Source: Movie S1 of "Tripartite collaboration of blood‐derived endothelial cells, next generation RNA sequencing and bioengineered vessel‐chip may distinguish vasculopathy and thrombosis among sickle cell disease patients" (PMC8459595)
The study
The authors grow blood outgrowth endothelial cells (BOECs) from a control and two SCD patients, one with hemoglobin SC and one with hemoglobin SS, and examine them by RNA sequencing, qRT-PCR and blood perfusion in microfluidic channels.

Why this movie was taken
It is the functional test. Collagen-coated channels (200 µm wide, 75 µm high) were lined with BOECs on all sides, then perfused with recalcified whole blood at 15 µl/min (shear rate 750 per s). Methods say the blood was from healthy donors; one passage calls it autologous. Blood carried FITC anti-CD41 (platelets) and fluorescent fibrinogen; the caption mentions only platelet adhesion, so the signal shown is presumably platelets, in a false-colour scale (apparently dark blue low, yellow high). Three strips, top to bottom: Control, SCD1, SCD2. SCD1 and SCD2 are probably the SC and SS patients, but this is not stated. Five frames, about 4 min apart; clock 0 to 15 min. Scale bar length not given for the movie.

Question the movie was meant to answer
How does platelet adhesion to the BOEC lining develop over time in each of the three channels, and does it differ between them?

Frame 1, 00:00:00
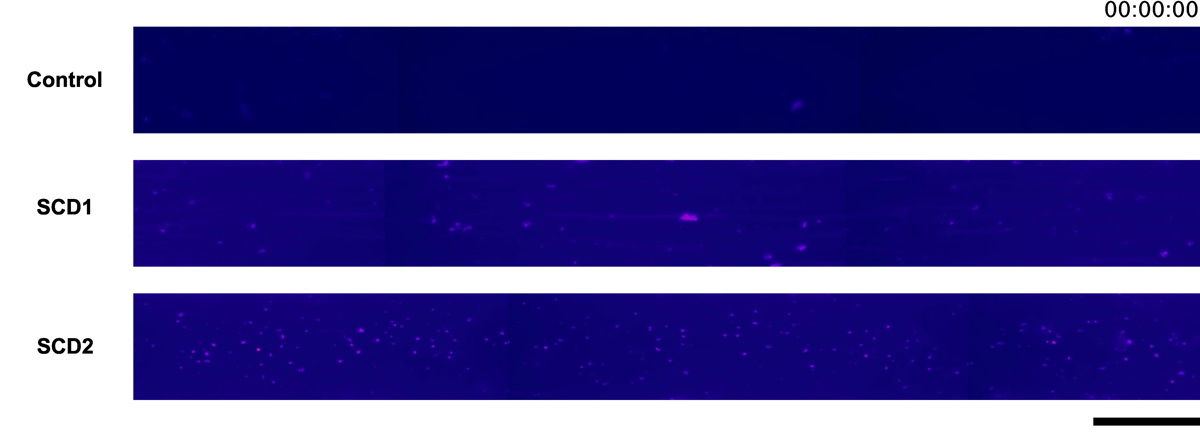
Each channel is a small artificial vessel: a BOEC monolayer on collagen separates flowing blood from a surface that strongly attracts platelets. Healthy endothelium keeps platelets in circulation with nitric oxide, prostacyclin, ADP-degrading CD39 and thrombomodulin, which restrains thrombin. Activated endothelium instead displays von Willebrand factor, P-selectin or tissue factor. Platelets can then tether through GPIb, arrest, and join one another through αIIbβ3 and fibrinogen; CD41 is the αIIb subunit, so the label marks platelets whether or not they are activated. Recalcification lets the blood clot, so thrombin can contribute. If all channels received healthy-donor blood, the test is whether patient endothelium itself recruits more platelets at this arteriole-like shear.

The linings already differ at clock zero, which may not be first contact with blood. The control is almost bare, with a few faint spots. SCD1 carries scattered platelet signal and a few small clusters, while SCD2 holds many more small, separate spots along its length, probably single platelets or tiny groups. This looks like early attachment, without large thrombi. The spots could mark activated endothelium or collagen exposed at gaps, since the BOECs are not visible here. The higher diffuse signal in both patient channels may be unbound label or background, so I would not count it as adhesion.

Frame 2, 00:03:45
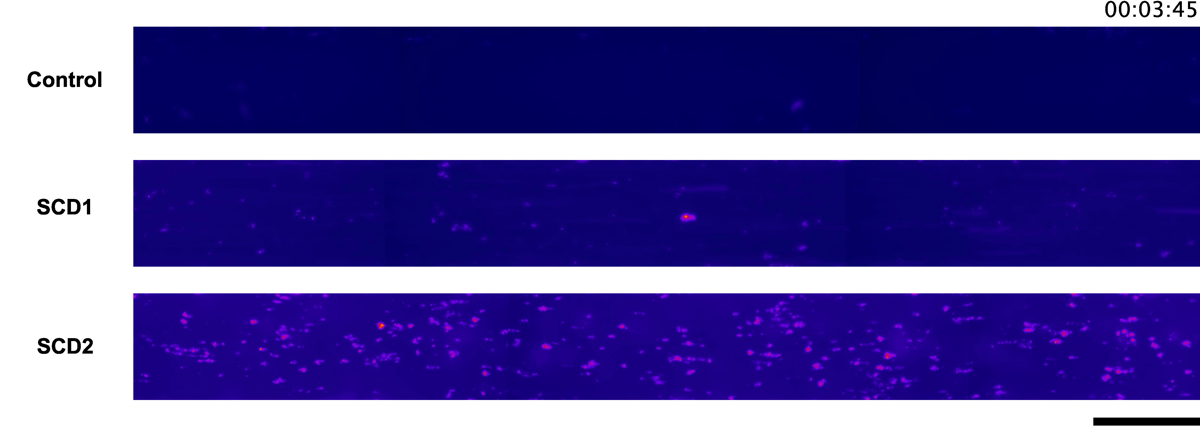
The SCD2 lining is now recruiting platelets quickly, and attachment is turning into aggregation. In under four minutes its small, separate spots have become many more and brighter deposits, several of them multi-lobed. New arrivals probably bind platelets already held, through αIIbβ3 bridged by fibrinogen or von Willebrand factor, with ADP, thromboxane and perhaps thrombin reinforcing activation. Many deposits form short rows along the channel axis. This could reflect capture downstream of an anchored platelet, platelets decorating flow-stretched von Willebrand factor strings, or slow translocation, which frames this far apart cannot separate. Coverage is patchy, suggesting that adhesive capacity varies along the lining, through uneven activation or gaps exposing collagen.

The SCD1 lining behaves differently: platelets come and go with almost no net gain. One pre-existing cluster brightens in place, consistent with platelet accumulation or tighter packing, and about two in five of the small spots are new, but nearly half of the original spots have dimmed. Such turnover would fit the short-lived GPIb bonds that support only transient adhesion to von Willebrand factor (PMC6763557), though slight defocus could add to the dimming. The control remains nearly bare, so its BOECs still offer few stable attachment sites. So far, only SCD2 shows widespread growth; the patient channels are not equivalent.

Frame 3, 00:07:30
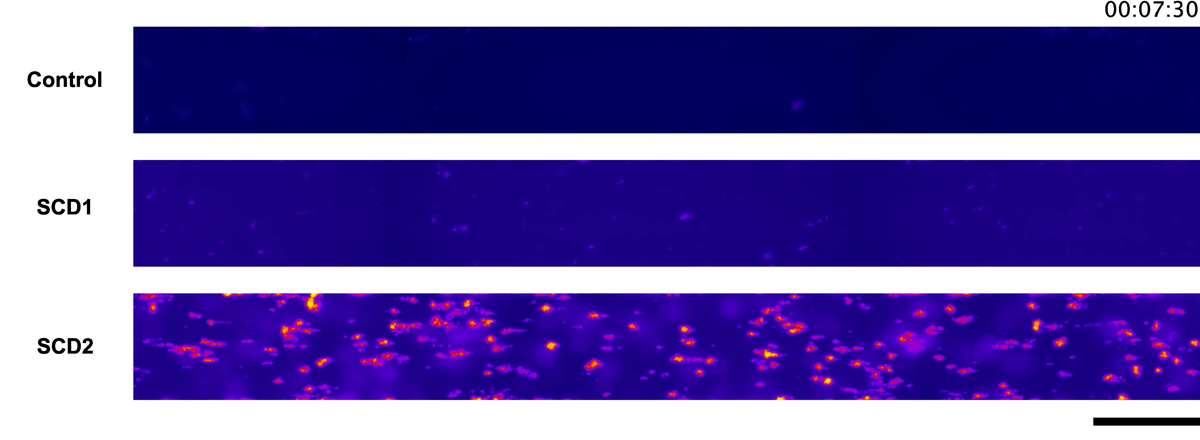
The SCD2 lining has moved from platelet capture to thrombus growth. Small deposits have merged into larger, much brighter aggregates, so platelets are now probably binding mainly to other platelets. Some small spots have gone, either absorbed or detached. Several aggregates have a dense head and a weaker tail, mostly pointing the same way along the channel, and many bright centres now lie roughly 5 to 10 µm further that way while others have stayed put. This fits recruitment in the slower flow behind each aggregate, or loosely held platelets being dragged by shear. Hazy patches are probably aggregates on the opposite wall, out of focus, since BOECs line all sides.

The SCD1 lining is losing bound platelets faster than it gains them: its bright cluster has lost about four fifths of its signal, roughly two thirds of the other spots have dimmed, and very few new ones have appeared. Some neighbouring deposits hold nearly steady, so the loss looks selective, suggesting breakup or embolization, and faint remnants stay anchored at many sites. The cluster's brightening was therefore transient. SCD1's even background rise is not evidence of adhesion. The control remains nearly bare, so blood flow and recalcification alone do not produce visible aggregates on that lining.

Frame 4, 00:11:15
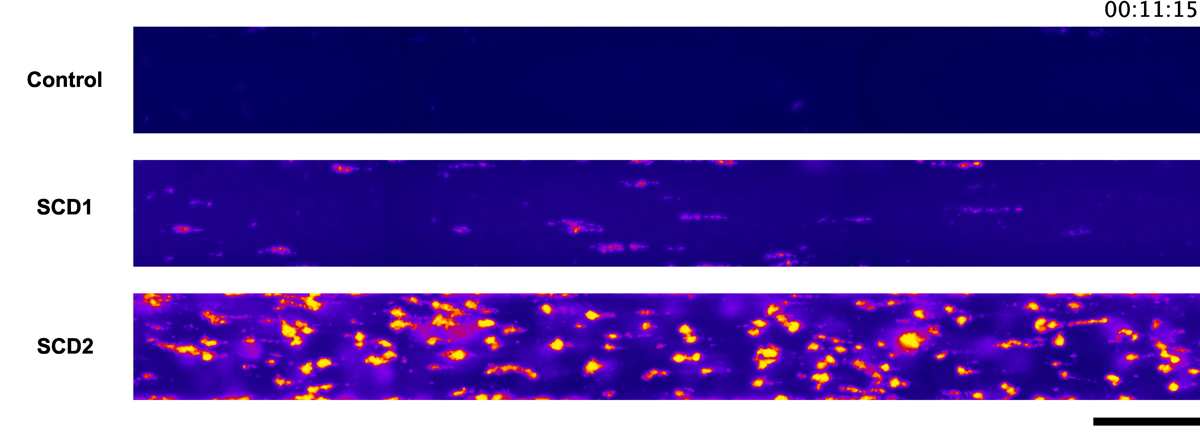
The SCD1 lining now supports aggregation after a long lag, and mostly where platelets were already held. Aggregates have appeared along the channel since 7.5 minutes; about three quarters overlap a faint deposit that was present then or begin within about 20 µm downstream of one, far more often than chance placement would give. The row that starts at the remnant of the lost bright cluster is one example. Surviving platelets, or the adhesive patch that held them, therefore probably seed the new growth. Most aggregates are drawn out along the flow axis or trail rows of spots, and several lie along the side walls, where shear is lower in rectangular channels (PMC6915557). The lag could reflect slow build-up of thrombin in recalcified blood, or endothelium that takes longer to lose its restraint; neither is measured here.

SCD2 thrombi mostly enlarge where they were already anchored, and neighbouring lobes fuse into compact masses, consistent with platelets adding to platelets and possibly with clot contraction. Gaps between them persist, so adhesion remains focal. Many cores now saturate the display, hiding further gain in signal. The control gathers only faint, small deposits along one side wall, so its lining still prevents visible thrombus growth.

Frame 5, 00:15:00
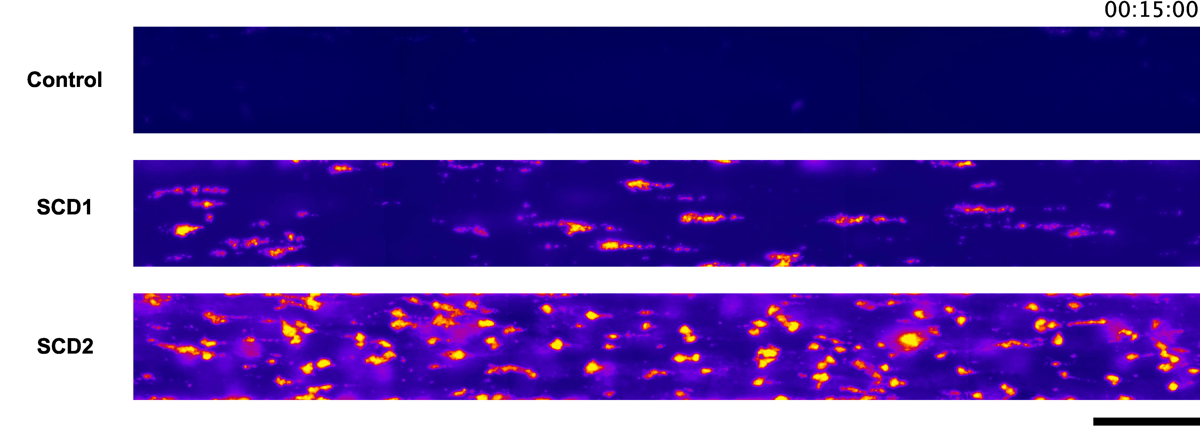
The SCD1 lining is now in its thrombus-growth phase, while SCD2 has stopped growing and its thrombi have begun to shrink or dim. In SCD1, nearly all clusters seeded by 11 minutes grow in place: rows of separate spots fill into continuous, brighter aggregates and lengthen along the channel. Bound platelets are probably capturing new ones, with growth favoured in the sheltered flow beside them. Recruitment also spreads to new sites, with many fresh rows and clusters making up about a quarter of the aggregate area. SCD1's even background falls as its aggregates grow, supporting its exclusion from adhesion.

SCD2 aggregates keep the same positions, but nine in ten cover less area at a fixed brightness, typically by about 15%. Saturation could still mask changes inside the densest cores, but the saturated area itself falls by nearly a third, which argues against hidden growth. Clot contraction, loss of loosely held outer platelets, or bleaching and slight defocus could explain this. The anchors no longer shift along the channel, which would fit stabilisation by fibrin, though fibrin is not visible here. The rising haze may be out-of-focus platelets.

The control stays nearly bare. Over 15 minutes, adhesion is early and extensive in SCD2, delayed in SCD1 and negligible in control, though with one channel each.

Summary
Each channel is a small artificial vessel in which BOECs determine whether flowing platelets stay in the blood or stick. Platelets that arrest can activate and capture others through αIIbβ3, with thrombin in recalcified blood probably reinforcing this. Neither endothelial activation nor thrombin is visible here.

The SCD2 lining held many small platelet deposits at clock zero. These multiplied by 3:45, grew into bright aggregates by 7:30, many of them creeping or growing downstream, and enlarged and fused at anchored sites by 11:15. By 15:00 their positions had not changed, but most had shrunk or dimmed slightly.

SCD1 began with scattered deposits that turned over without net gain at 3:45. One cluster brightened, then lost most of its signal by 7:30 as other spots faded. Flow-aligned aggregates appeared by 11:15, mostly at or just downstream of surviving deposits, and were longer, brighter and more numerous at 15:00. The control lining kept a few faint spots and gained only faint deposits, mainly along one side wall. Where aggregates formed, adhesion was focal, with bare gaps between them even at the end.

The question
Platelet adhesion differs clearly between these three channels. In-focus deposits cover about 0.6, 5, 14, 24 and 22% of the SCD2 strip at the five times, and 0.4, 0.4, 0.2, 3 and 9% of SCD1, while the control stays below 0.1%. Adhesion is thus early and extensive in SCD2, delayed in SCD1 and negligible in control. These figures depend on the brightness threshold, but the ranking is clear.

The control result fits a similar assay, in which healthy recalcified blood left almost no platelets on quiescent endothelium in 15 minutes and adhesion rose with the dose of an inflammatory cytokine (PMC4963439). For SCD endothelium in general the movie answers only partly. It shows one channel per donor, display saturation masks the densest SCD2 cores, and clock zero may not be first blood contact. BOECs are not visible, so endothelial activation cannot be separated from gaps exposing collagen, and the blood source is described inconsistently.

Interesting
Early SCD1 deposits mark where later thrombi form, although most of them dim first. About three quarters of the aggregates at 11:15 overlap or begin just downstream of a deposit present at 7:30, several times more than expected by chance, including at the site of the lost bright cluster. Residual platelets, von Willebrand factor, fibrin or a persistent collagen gap could seed growth once thrombin builds up. The spatial link is clear, the mechanism a guess; faster imaging with a thrombin inhibitor and fibrin readout would test it.

SCD1 aggregates are mostly long, flow-aligned rows: about two thirds are more than twice as long as wide at 15:00, against a third or fewer in SCD2 at nearly every stage. Youth alone is therefore an unlikely reason. In a similar device, thrombi on inflamed endothelium were teardrop-shaped and those on bare collagen formed long tethers (PMC4963439), so collagen gaps in SCD1 are one candidate and von Willebrand factor strings another. VE-cadherin, collagen and von Willebrand factor staining, with ADAMTS13 treatment, could distinguish these.

SCD2 growth stops between 11:15 and 15:00 and most thrombi shrink or dim while bare gaps persist. Contraction, loss of outer platelets, reduced flow or few adhesive sites could cause this, and bleaching or defocus could contribute. Confidence is moderate; unsaturated imaging with pressure or flow measurements would help.

